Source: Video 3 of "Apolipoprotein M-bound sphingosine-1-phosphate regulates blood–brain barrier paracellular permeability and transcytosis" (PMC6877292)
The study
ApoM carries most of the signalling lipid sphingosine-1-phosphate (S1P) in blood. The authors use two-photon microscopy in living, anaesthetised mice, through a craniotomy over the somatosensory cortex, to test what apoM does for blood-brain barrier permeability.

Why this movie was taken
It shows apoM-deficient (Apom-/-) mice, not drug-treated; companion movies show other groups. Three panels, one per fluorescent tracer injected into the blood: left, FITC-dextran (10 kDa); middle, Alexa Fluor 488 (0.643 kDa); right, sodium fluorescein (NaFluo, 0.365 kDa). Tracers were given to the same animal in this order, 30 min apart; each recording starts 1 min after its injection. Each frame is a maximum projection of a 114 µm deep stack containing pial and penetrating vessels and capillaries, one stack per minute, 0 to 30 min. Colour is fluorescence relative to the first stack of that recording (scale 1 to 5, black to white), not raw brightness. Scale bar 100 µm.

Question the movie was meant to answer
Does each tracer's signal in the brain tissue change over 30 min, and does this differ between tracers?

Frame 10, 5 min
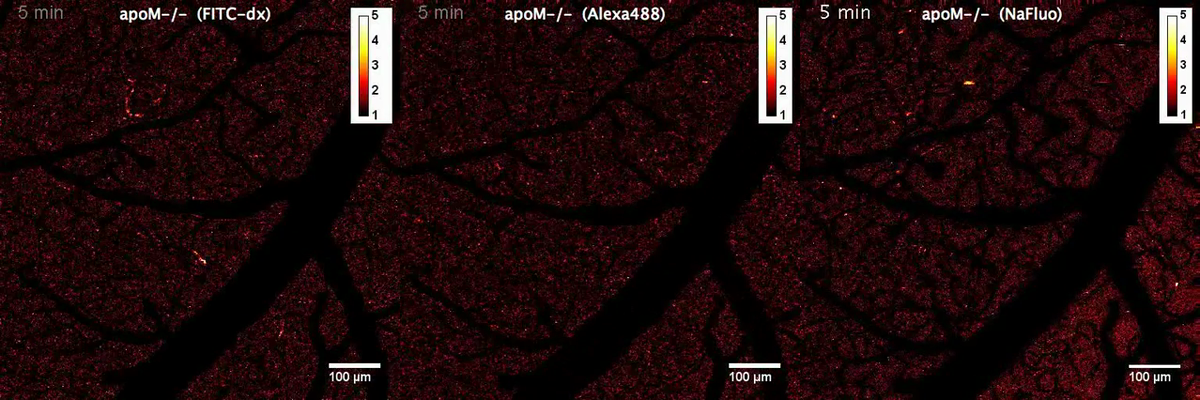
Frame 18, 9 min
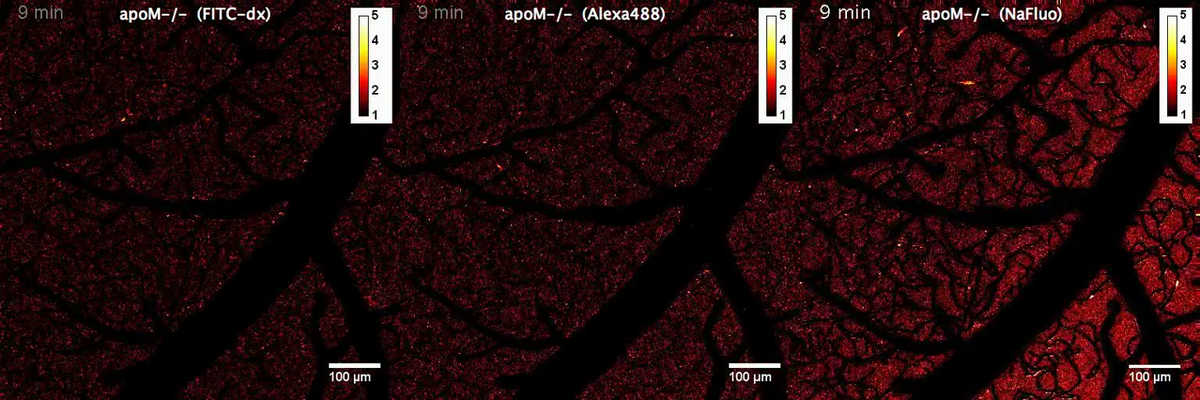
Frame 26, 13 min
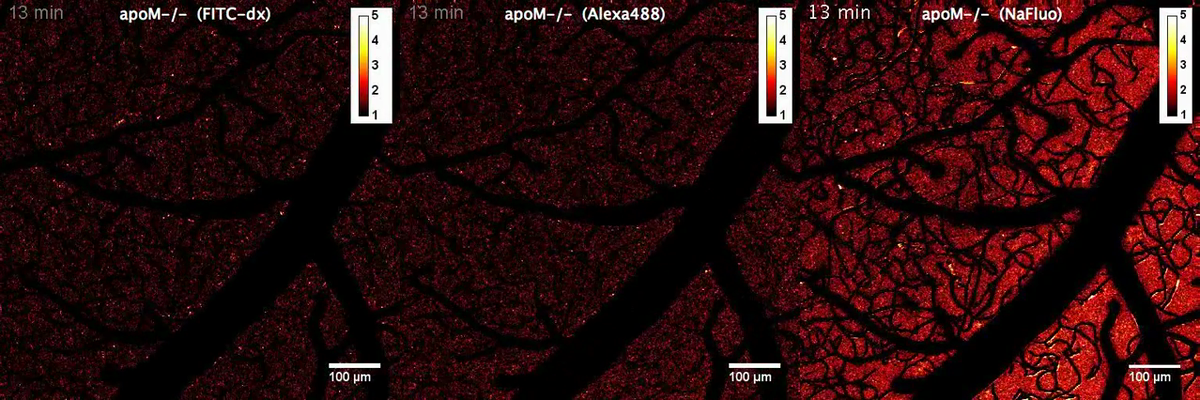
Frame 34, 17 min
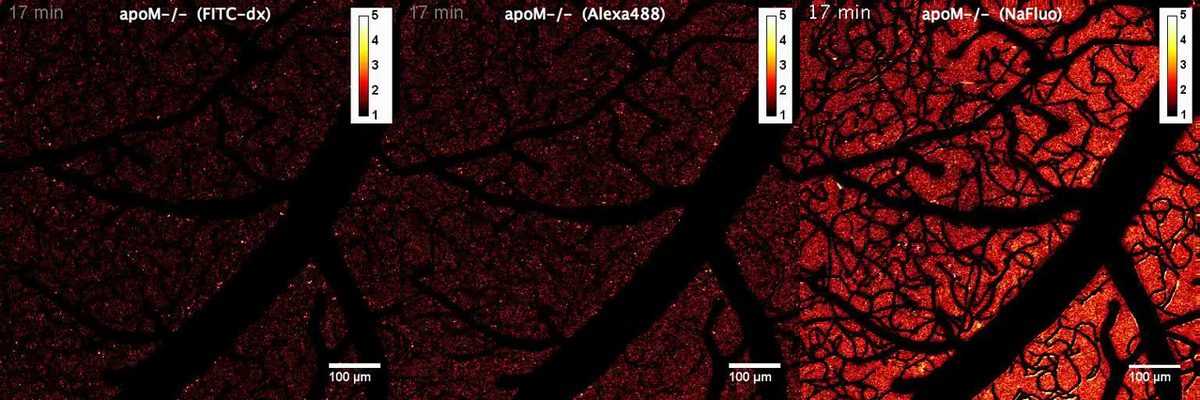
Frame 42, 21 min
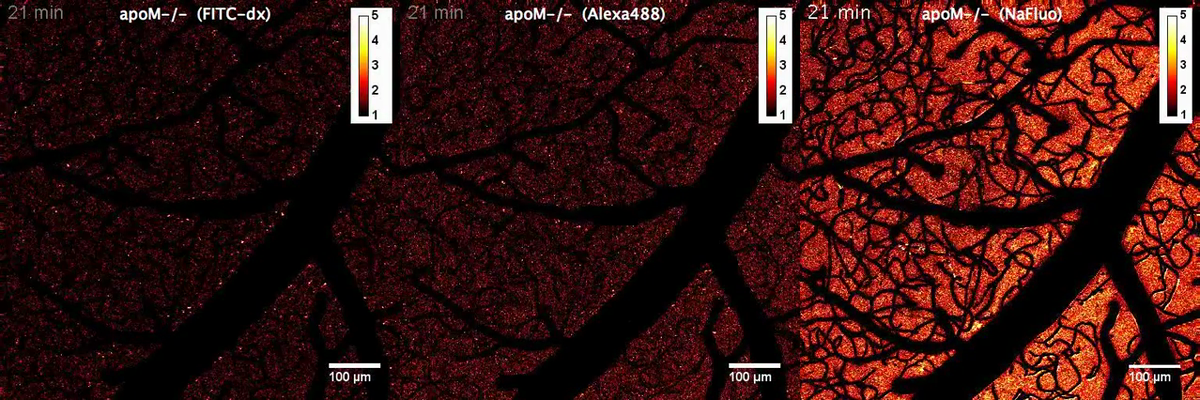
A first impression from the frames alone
Fluorescein entry is delayed, not only smaller, in cortex far from the large vessel. In frames: tissue beside the side branch separates at about 4 min and leads throughout. The farthest cortex follows several minutes later and ends lower, while tissue just across the large vessel catches up. Inference: a dimmer baseline would scale the curve without delaying it, so territories may differ in permeability, perfusion or plasma supply. Falling scattered vessel light, or a baseline that already includes early dye, could mimic a delay.

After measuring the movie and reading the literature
Dye reaches one brain corner minutes earlier
In one recording from one mouse lacking apolipoprotein M, a small dye leaking from blood rose in brain tissue at one corner of the view several minutes before the opposite side, in a smooth sweep that ignored the large vessel between them; the cause is untested.

When fluorescein leaks into the cortex of this apoM-deficient mouse, it does not rise everywhere at once. I converted the colours back to relative fluorescence and followed tissue between vessels. All regions start alike. By 8 min lower-right tissue has reached 1.72 and the far upper-left 1.36.

The first reader's central point holds in this one recording: it is a delay, not only a smaller rise. In 65 of 73 tiles a delay of at least 1 min is favoured over scaling, and in 63 of 73 after allowing for falling plasma light up to 20% of baseline. The farthest tissue lags by about 5 min and rises fastest at 17-18 min rather than 6-9. Different corrections for the black display floor keep the lag, and lateral drift is negligible.

Two details do not hold. Side-branch tissue is overtaken at about 19 min. The large vessel does not set the pattern: timing slopes smoothly across the field, with no step at the vessel, and on the lower-right side tissue nearer the vessel is later.

The generality is poor. The smooth sweep is clear in 1 of 6 fluorescein recordings. The other knockout field has delayed tiles (40 of 62) but little planar order (R2 0.27); controls have 4-18 of 54-72, with weak signals. Without a plasma term many control tiles also look delayed, so the bare test is not specific. Alexa 488 in the same animal is stronger on the same side, yet only 9 of 68 tiles are delayed and without planar order.

The cause is untested. I lean, at about 40%, towards stronger or earlier entry at or beyond the lower-right side with some spread, but a simple edge-diffusion model fits poorly. Smoothly varying local permeability and masking by maximum projection remain open; a soft threshold fits even better than a lag, though with an extra parameter and large thresholds. Plasma light or residual Alexa probably adds some delay: sequential wild-type fluorescein is flat for about 9 min, whereas wild-type fluorescein alone rises at once.

The paper prints the uneven last frame, plots only averaged curves and notes fast fluorescein diffusion. The nearest opened studies locate fluorescein leak by depth in another disease model and measure its spread round single vessels. What is left as new is a description of one field. Deciding test: raw single-plane stacks, one tracer per animal, several knockout fields, with the window edge mapped.

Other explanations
1) Local territories differing in permeability or perfusion, varying smoothly (20%). For: curve shapes differ; Alexa size shares the direction. Against: territories bounded by the large vessel predict a step and none is seen; constant leak with a linear size gradient fits poorly (rms 0.133-0.136). Perfusion was not measured.
2) Falling plasma or scattered light, or residual Alexa 488 (15% as main cause; probably contributes). For: sequential WT NaFluo is flat for about 9 min while WT NaFluo alone rises at once (different mice); delay in that WT field drops from 49/72 to 4/72 tiles once a plasma term is allowed. Against: the same allowance leaves 63/73 tiles here; as sole cause it needs about 1.1 times the whole baseline in G, D, F and E. The plasma curve was read by eye from Fig. 1f.
3) Masking by maximum projection, or the display floor (20%). For: a soft-threshold transform of the A2 curve fits better than a lag (rms 0.012-0.022 v 0.03-0.067), though with one more free parameter. Against: thresholds of 1.1-2.0 F0 in D, F and E look too large; floor correction leaves the lag. Not excluded.
4) Dimmer baseline scaling one curve: rejected for this field.
5) Lateral drift: rejected. Axial drift or window tilt: untestable (5%).

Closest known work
Nearest opened: PMC13661524 (passages): same kind of two-photon NaFluo assay, craniotomy position and S1PR1 agonist, in Huntington-model mice; leak confined to the sub-pial layer, capillary bed unchanged. Same: leak is not uniform in space. Different: disease model, and depth rather than a sideways delay.
PMC7595173 (opened, passages): multiphoton spread of fluorescein from single rat cortical vessels, giving permeability and effective diffusion (0.43-0.45 of free). Same: minutes-scale spread of fluorescein in cortex. Different: tens of micrometres round one vessel, wild-type rat.
PMC6877292 (source, opened): same movie, group curves, no regional timing.
PMC3085294 (abstract only): spatial barrier opening in cranial windows, ex vivo.
Left as new: only the description of a field-wide sideways delay in one Apom-/- recording. Nine searches of open titles and abstracts found no such map.

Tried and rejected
One-factor scaling. Display floor as whole cause. Lateral drift. Large vessel as source or boundary. Plasma as sole cause, and bounded to 20% (63/73 tiles still delayed). Edge diffusion with uniform leak: poor fit. Linear gradient of constant leak: poor (0.133-0.136). Gradient with lag: parameters meaningless, rms 0.128, not used (all); so no position-based model fits the whole field. My earlier claim that Alexa 488 supports the delay was dropped: it supports size only. My earlier claim that Video 1 weakly repeats the sweep was narrowed: planar lag R2 is only 0.27-0.33. Threshold-crossing lags mix amplitude with delay. Mean-based Video 1 knockout maps were upset by white rims at moved capillaries and replaced by medians.

